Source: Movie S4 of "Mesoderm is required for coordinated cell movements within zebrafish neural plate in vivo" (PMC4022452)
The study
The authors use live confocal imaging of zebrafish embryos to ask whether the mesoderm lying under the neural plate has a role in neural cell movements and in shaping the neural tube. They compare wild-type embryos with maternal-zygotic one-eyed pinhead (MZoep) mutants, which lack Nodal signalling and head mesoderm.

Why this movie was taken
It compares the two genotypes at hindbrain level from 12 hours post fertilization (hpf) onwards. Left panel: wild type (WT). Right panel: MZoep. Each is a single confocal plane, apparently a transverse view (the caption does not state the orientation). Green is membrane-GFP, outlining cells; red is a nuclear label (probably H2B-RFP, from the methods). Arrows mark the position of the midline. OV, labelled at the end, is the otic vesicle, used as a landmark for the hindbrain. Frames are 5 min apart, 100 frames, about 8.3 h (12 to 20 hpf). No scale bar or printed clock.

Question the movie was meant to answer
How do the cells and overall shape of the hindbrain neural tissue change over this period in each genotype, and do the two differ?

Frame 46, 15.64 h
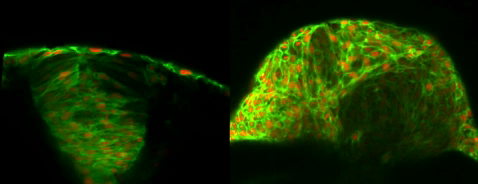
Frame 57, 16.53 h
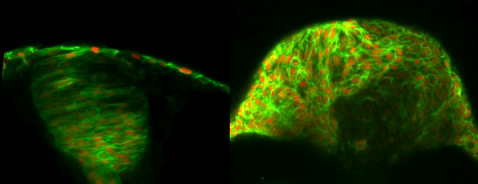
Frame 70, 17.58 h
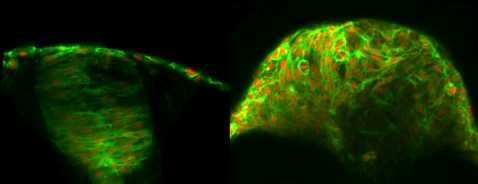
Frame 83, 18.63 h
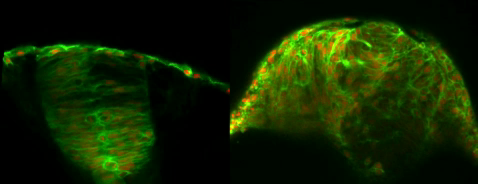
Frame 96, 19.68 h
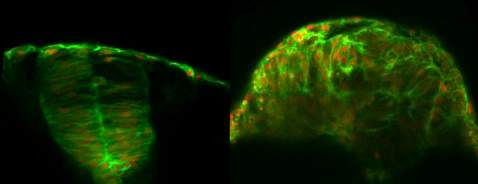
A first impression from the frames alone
A straight crosswise membrane line appears in the mutant core about an hour before the wild-type seam, then breaks up. Frames: a thin straight membrane-GFP line is visible from about 16.8-17.0 h, lengthens by 17.4-17.6 h and is lost by about 18.6 h. It lies at right angles to the wild-type seam, which becomes visible only from about 17.9 h and is continuous by 19.35 h. Inference: the core may act as a separate rod in which superficial and deep halves, not left and right halves, meet. This would be an apical-like plane turned by about 90 degrees, formed on time or early but not maintained. A boundary between two core layers, or one long cell interface, are alternatives.

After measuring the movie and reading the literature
Crosswise membrane seam inside one mutant fish hindbrain
In one zebrafish mutant embryo lacking head mesoderm, a straight crosswise membrane seam forms deep in the misshapen hindbrain; it resembles the scattered inner (apical) surfaces the source paper shows in fixed mutants, but its identity is untested.

What cannot be tested comes first. Whether the line is apical needs a marker such as ZO-1 or Pard3; whether it is a sheet needs depth; whether it is typical needs more embryos. This is one line in one MZoep embryo in one plane, and none of the three other movies has membrane label in a mutant at this stage.

The wild-type hindbrain builds one apical seam where left and right cells meet. In this MZoep embryo, which forms a broad mound instead, a straight crosswise line appears in the dim core. It is real: in a search at all angles it is the strongest straight feature in 7 of 15 windows, every one from frame 66 to 84. It follows one continuous path, sinking about 20 pixels with the tissue, and grows from about 14 to 27 pixels, or 43 at frame 80 with a side arm. Before about frame 63 it is seen in the kymograph but not by the search.

Two details of the observation change. The loss is later than stated: the line is still measurable at 19.4 h. And its lead over wild type depends on the measure. As a sharp line against near flanks, the mutant passes 1.30 at 17.3 h and wild type only at about 19.2 h. As broad enrichment against far flanks, the wild-type ventral midline passes it first, at 16.3 h versus 17.5 h. The mutant core is dim and wild-type midline cells are rounding up, so I make no claim about timing.

The likeliest identity is an ectopic apical seam. The paper shows a long, nearly crosswise ZO-1 line deep in a fixed MZoep hindbrain at 24 hpf (Fig. 1E) and scattered Pard3-GFP at 18-20 hpf (Fig. 2B). Neural cells placed elsewhere polarise on schedule (PMC3623869). From frame 84, other lines at other angles reach similar contrast, which fits scattered surfaces better than one rotated plane.

Measurements against this reading: cells beside the line showed no coherent orientation, and no lumen could be shown on it. A boundary between cell groups or a long cell interface remains possible. Its break-up may be real, or the tissue may have left the plane.

What is new is small: a live record of one membrane line, probably a known kind of surface, forming over about two hours. Lack of mesoderm as its cause is the paper's general conclusion, not something this line shows.

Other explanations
1. Boundary between two core populations, or a basal/ECM interface: about 17%. For: slightly different green above and below (about 28 versus 24); deep ectopic GFAP in MZoep (Fig. 1G). Against: it appears and brightens during the movie rather than being there from the start. Untested: no laminin.
2. One or two long cell interfaces: about 15%. For: cell junctions along the line were not resolved. Against: 27-43 px long while nuclei look about 8 px wide by eye.
3. Codec or display artefact: under 3%. Against: continuous movement through about 20 px with tissue.
Separately, for its break-up only: drift out of the single plane or incoming cells, about 50%. Left MZoep tissue falls from green 115 to 65 over frames 56-100 while the core stays 31-36, and labelled cells enter the core after frame 80. 'Not maintained' is therefore untested.

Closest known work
Nearest, opened: PMC4022452 (source). Same genotype, level and view; ectopic, variously oriented ZO-1 lines at 24 hpf and scattered Pard3-GFP at 18-20 hpf. Left as new: the live history of one membrane line, 16.5-19.4 h.
PMC3623869, passages opened: neural cells moved to ectopic sites polarise Pard3-GFP on the neural-rod schedule and form a small lumen, ZO-1 central, laminin outside. Same: on-time polarity away from the midline. Differs: wild-type cell clusters.
PMC2214732, passages opened: MZoep hindbrain with no apparent midline, shortened dorsoventrally, sometimes split. Differs: no seam dynamics in the passages read.
PMC5994761, passages opened: opposing apical adhesions set mirror symmetry; ZO-1 scattered in N-Cad mutants. Differs: other mutants.
PMC2791883, PMC7774892, PMC10659374: abstract openings only; no crosswise MZoep seam mentioned there.

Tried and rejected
- Fibre orientation beside the line: incoherent; does not support cells meeting end-on.
- Lumen by darkness above the line: negative; the dorsal cavity region did darken, but from a bright start, so it is a weak positive control.
- Best-line search restricted to near-horizontal or near-vertical angles: jumps to other structures in several early windows and after frame 84; not used there.
- Hessian ridge survey: found the known line in only 1 of 9 windows, so it failed its positive control and is discarded. The any-angle search replaced it.
- Early claim that WT is not behind: withdrawn, since the sharp-line measure puts MZoep first and the broad measure puts WT first.
- Red dip beside the line: only about 5-15 grey levels, chroma compression possible; not used.
- Duplicate frames: none; minimum consecutive difference 4.0.

